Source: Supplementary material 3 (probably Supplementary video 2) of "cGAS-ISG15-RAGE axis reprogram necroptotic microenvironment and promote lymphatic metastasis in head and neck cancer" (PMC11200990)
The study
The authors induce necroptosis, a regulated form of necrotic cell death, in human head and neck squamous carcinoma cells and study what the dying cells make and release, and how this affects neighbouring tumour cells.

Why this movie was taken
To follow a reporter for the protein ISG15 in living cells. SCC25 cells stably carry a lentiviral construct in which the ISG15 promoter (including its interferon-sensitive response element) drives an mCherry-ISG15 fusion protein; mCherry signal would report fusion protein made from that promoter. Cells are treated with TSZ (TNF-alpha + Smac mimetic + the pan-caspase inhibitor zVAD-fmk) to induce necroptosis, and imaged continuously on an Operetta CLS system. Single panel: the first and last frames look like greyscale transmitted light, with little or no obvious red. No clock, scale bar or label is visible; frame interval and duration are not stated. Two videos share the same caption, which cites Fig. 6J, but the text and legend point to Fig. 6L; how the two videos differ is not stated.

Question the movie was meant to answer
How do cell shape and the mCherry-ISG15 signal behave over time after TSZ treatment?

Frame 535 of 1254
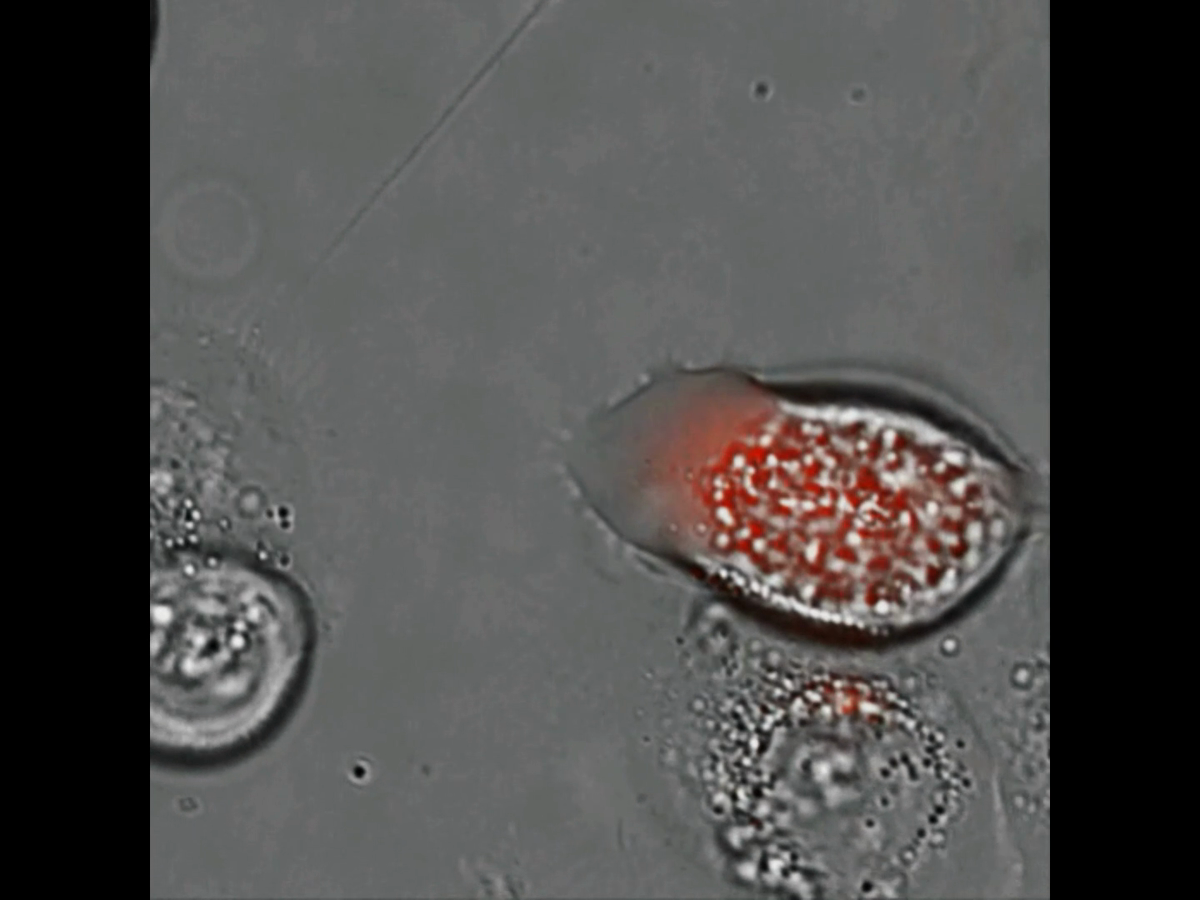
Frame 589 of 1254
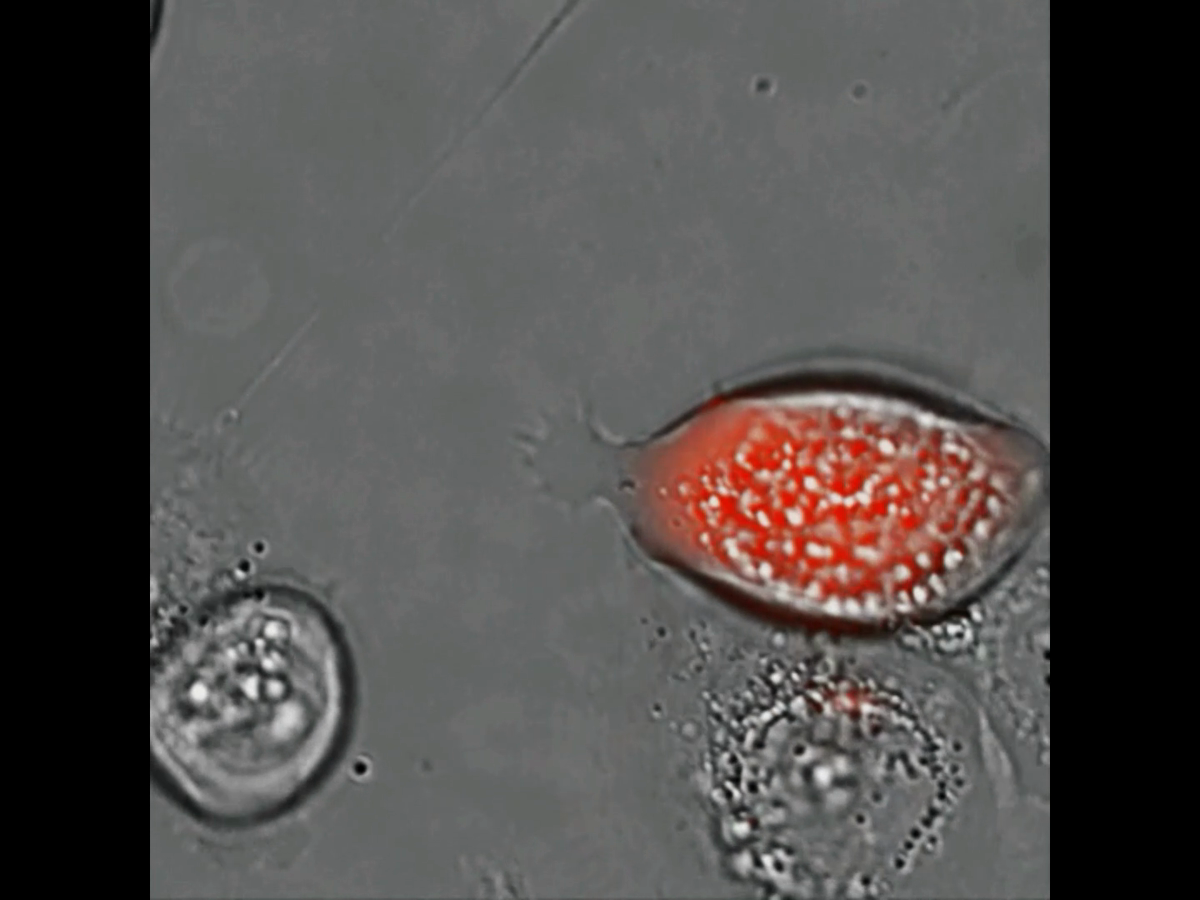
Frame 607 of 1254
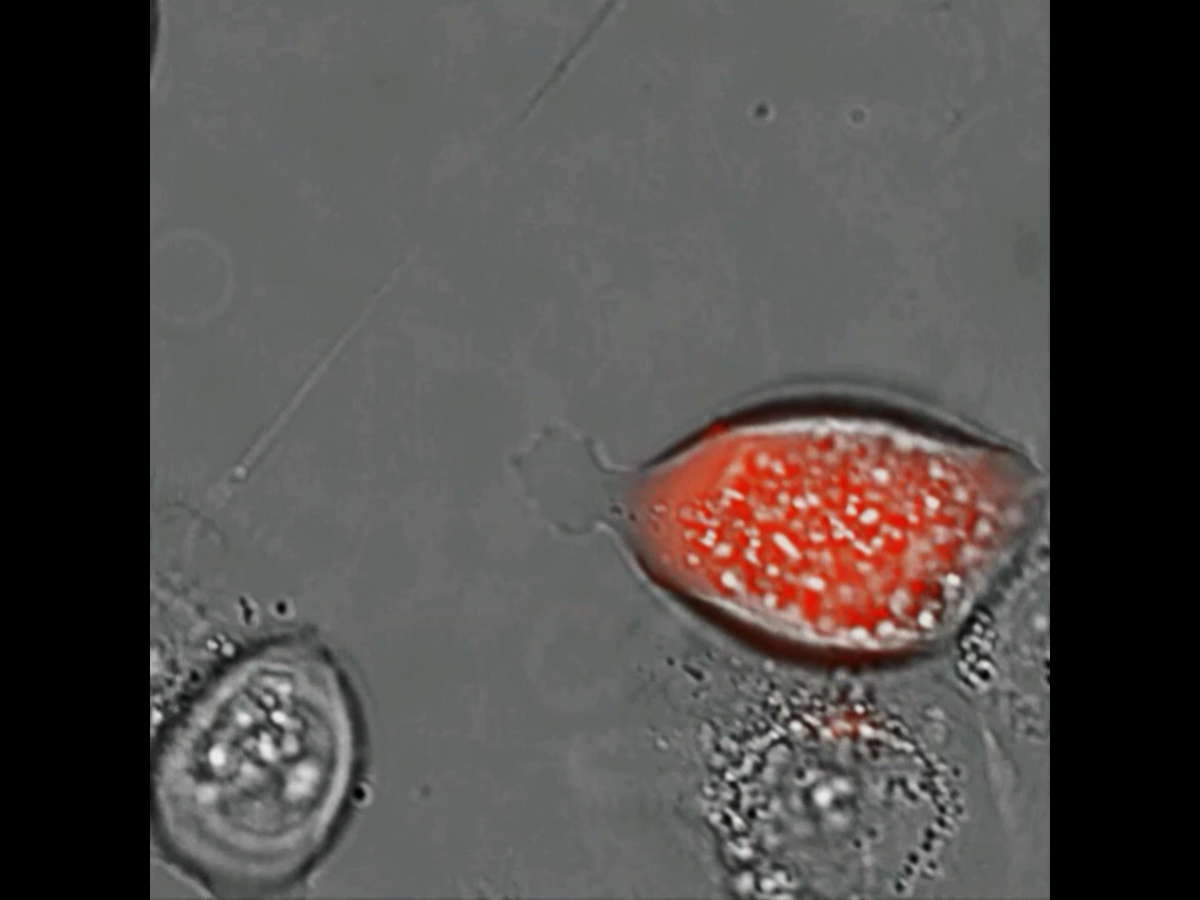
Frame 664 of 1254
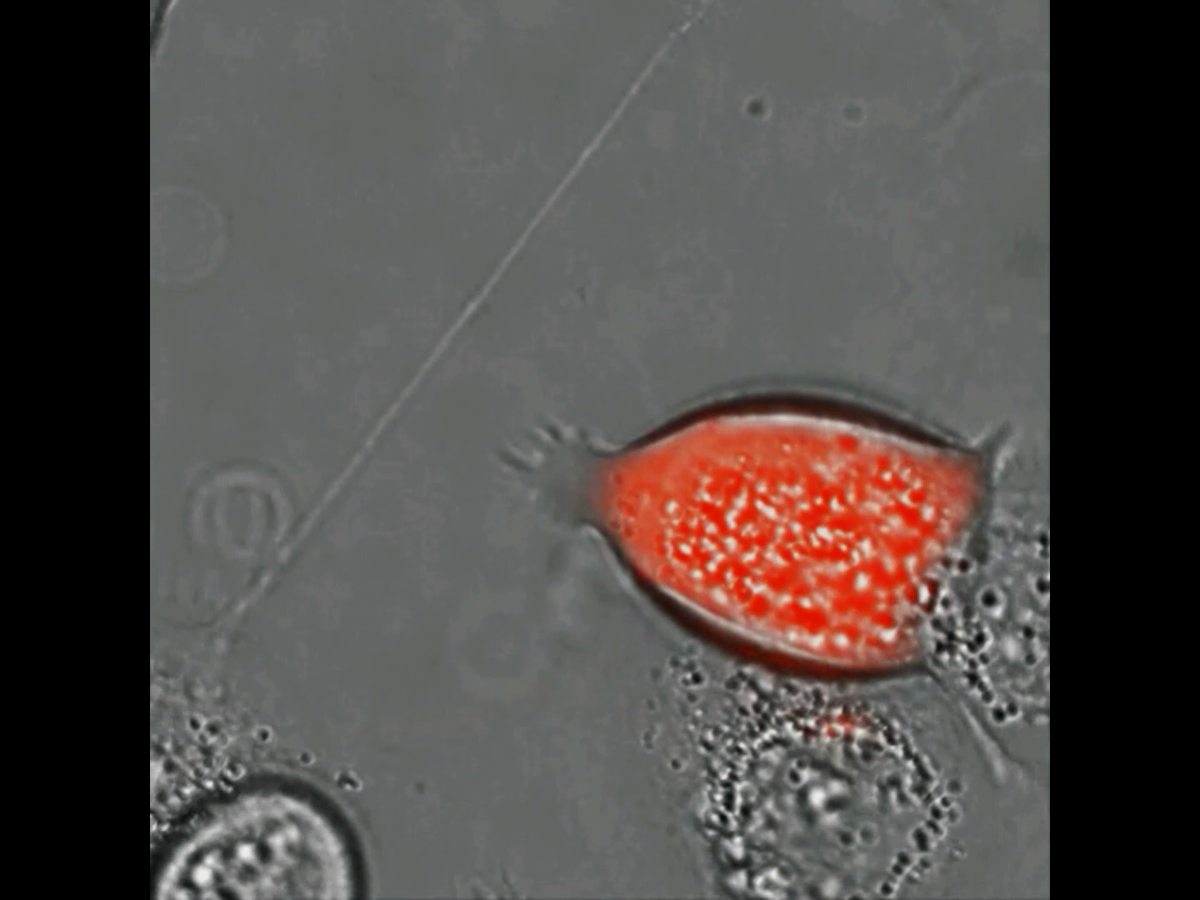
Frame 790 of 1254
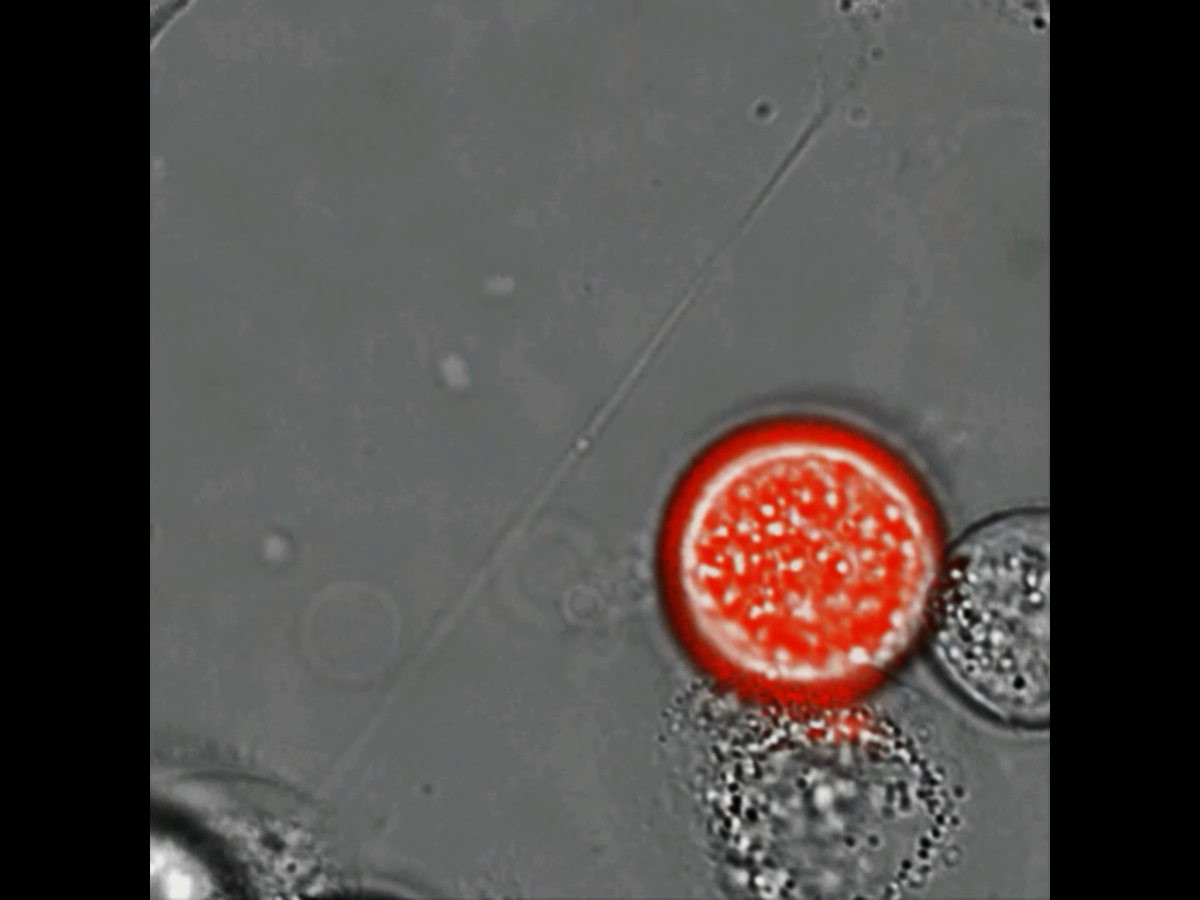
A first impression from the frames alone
Reporter accumulates while the cell is spread and polarised, stops as it rounds, and lysis follows only after a long plateau. Seen: the strong second rise begins as the front lamella forms (about 501). It levels off as the front anchorage fails (about 680-715), and signal then stays flat or falls slowly for more than 300 frames before abrupt lysis. Inference: net production may shut down well before membrane failure, perhaps because loss of adhesion lowers translation or because the dying cell stops making protein. The ISG15 would then belong to a limited adherent window and not to the terminal phase. Alternatives are display saturation hiding further gain, bleaching, ordinary turnover, or coincidence in one cell. The notes describe the two-step rise but do not treat the link to adhesion as a hypothesis.

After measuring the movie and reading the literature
Red reporter plateau begins at display ceiling
In 2 of 2 bright dying cells the red reporter levels off when the film's red display reaches its ceiling, so the apparent stop as the cell rounds up cannot be dated, and no link between attachment and protein production is shown.

A head and neck cancer cell pushed into necroptosis makes a red ISG15 reporter, rounds up, waits, then bursts. The first reader proposed that production belongs to the attached phase and stops as the cell lets go.

The decisive tests (raw red images, contact area, a bleaching control, forced detachment) cannot be run on these files. The tests that could be run went against the adhesion link.

The sequence is seen in 1 of 1 bright cell in this movie. A lamella is present by about 490-499, red climbs from about 508-517, levels off near 682, and is lost between 1045 and 1048; the cell is round at about 739-748. Rise, plateau and abrupt loss recur in the 1 bright cell of the companion movie.

In 2 of 2 cells the plateau starts at the ceiling of the red overlay. In the main cell the earlier rise, extrapolated, meets the ceiling at frame 641, and 83% of the core lies above R 200 by 682, before rounding finishes. Production could have continued unseen.

Before the cap, accumulation rate shows no relation to shape: rho 0.15 with axis ratio in the main cell (9 steps) and -0.26 in the other (12 steps). The second cell reddens while compact, without a lamella. After its core caps, its unsaturated rim still rises from 86 to 108 while it becomes rounder, by added protein or by geometry.

One observation favours a real halt. In the main cell's sphere phase the dim rim falls from 74 to 55. But the same rim barely moved in the spindle while total red rose 3.8-fold, so it is a poor gauge in this cell, and the neighbour's spot could not control for bleaching. I give 55% to net accumulation being non-positive in this one sphere; its cause is untested. Also against my reading: in 2 of 2 cells the strong rise follows partial respreading, so attachment may still be permissive.

The second cell also loses red over about 50 frames before its abrupt loss, perhaps a slow leak or a focus change.

The paper reports induction with swelling and disconnection and release at rupture, and plots no intensity; its other live series, Supplementary Fig. 4F, follows mitochondrial DNA. Opened papers describe persistent cytokine expression and continuing synthesis during necroptosis, and lower translation after detachment in other cells.

Verdict: sequence confirmed; stop time is a display effect; adhesion interpretation not supported.

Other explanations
1. Adhesion loss lowers translation. FOR: stop and rounding within about 60 frames in 1 cell; both cells redden after partial respreading; detachment can suppress protein synthesis via PERK-eIF2alpha (PMC13648863). AGAINST: level-off coincides with the ceiling; rate unrelated to shape before it (n=9 and 12 steps); movie 2 rim still rises while rounding. 5%.
2. Protein synthesis stops, or balances turnover, before lysis. FOR: main sphere rim flat then falling. AGAINST: movie 2 rim rises after the cap; published continuing synthesis in necroptosis (PMC8379748). 20-25%.
3. Bleaching. FOR: slow decline. AGAINST: none decisive; the neighbour's spot is swamped by halo from about 740 and then drops from about 69 (980s) to about 5 (1070s) when the bright cell lyses, so it cannot serve as control. Undetermined.
4. Slow leak before rupture. FOR: movie 2 total 7.27 -> 5.28e6 and rim 95 -> 44 over 973-1018 before abrupt loss at 1021-1024. AGAINST: main cell shows only gentle drift; focus change possible. About 50% for movie 2's cell only.
5. Geometry or focus. FOR: rim +60% during main rounding, one-sample step in movie 2. AGAINST: stable sphere outline in main. Contributes; size unknown.

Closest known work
NEAREST: PMC11200990, the source (opened): same cells, same induction-then-release. Left as new: only the plateau and its relation to shape, and the plateau's start is a display effect.
PMC5923285 (opened): TSZ causes a second, robust and persistent wave of cytokine mRNA as cells begin to die; population mRNA, not ISG15 protein or shape.
PMC8379748 (opened): says protein synthesis continues after necroptosis begins, perhaps after loss of membrane integrity, citing Orozco 2019 (not found by search, not opened); opposes an early shutdown.
PMC6203740 (opened): HMGB1-mCherry release in burst (about 7 min) or sustained (about 109 min) mode; resembles the abrupt loss and possible leak; different protein and cells.
PMC13648863 (opened): detachment lowers protein synthesis via PERK-eIF2alpha; no necroptosis.
PMC7305196 (opened): MLKL chronology in single cells; no reporter accumulation.
PMC10165398 (abstract only): partial adhesion loss drives rounding; no protein production.

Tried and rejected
Integrated red as total protein: rejected because the core caps. R>=250 as saturation test: missed the cap, which sits near 210-225. Rim as an unsaturated gauge: passes its control in movie 2, fails in the main spindle, so it supports only a weak statement about the main sphere. Neighbour spot as bleach control: wrong window in a check (values discarded), halo-contaminated in a check. Rate versus shape before the cap: no association in either cell, but few steps and mask area only. First segmentation of movie 2 crashed, redone in a check. Duplicated frames: none among kept frames. Linear clock from Fig. 6L: fails at early panels. Global display change at the movie 2 step: background red unchanged, gain change in bright pixels not excluded.

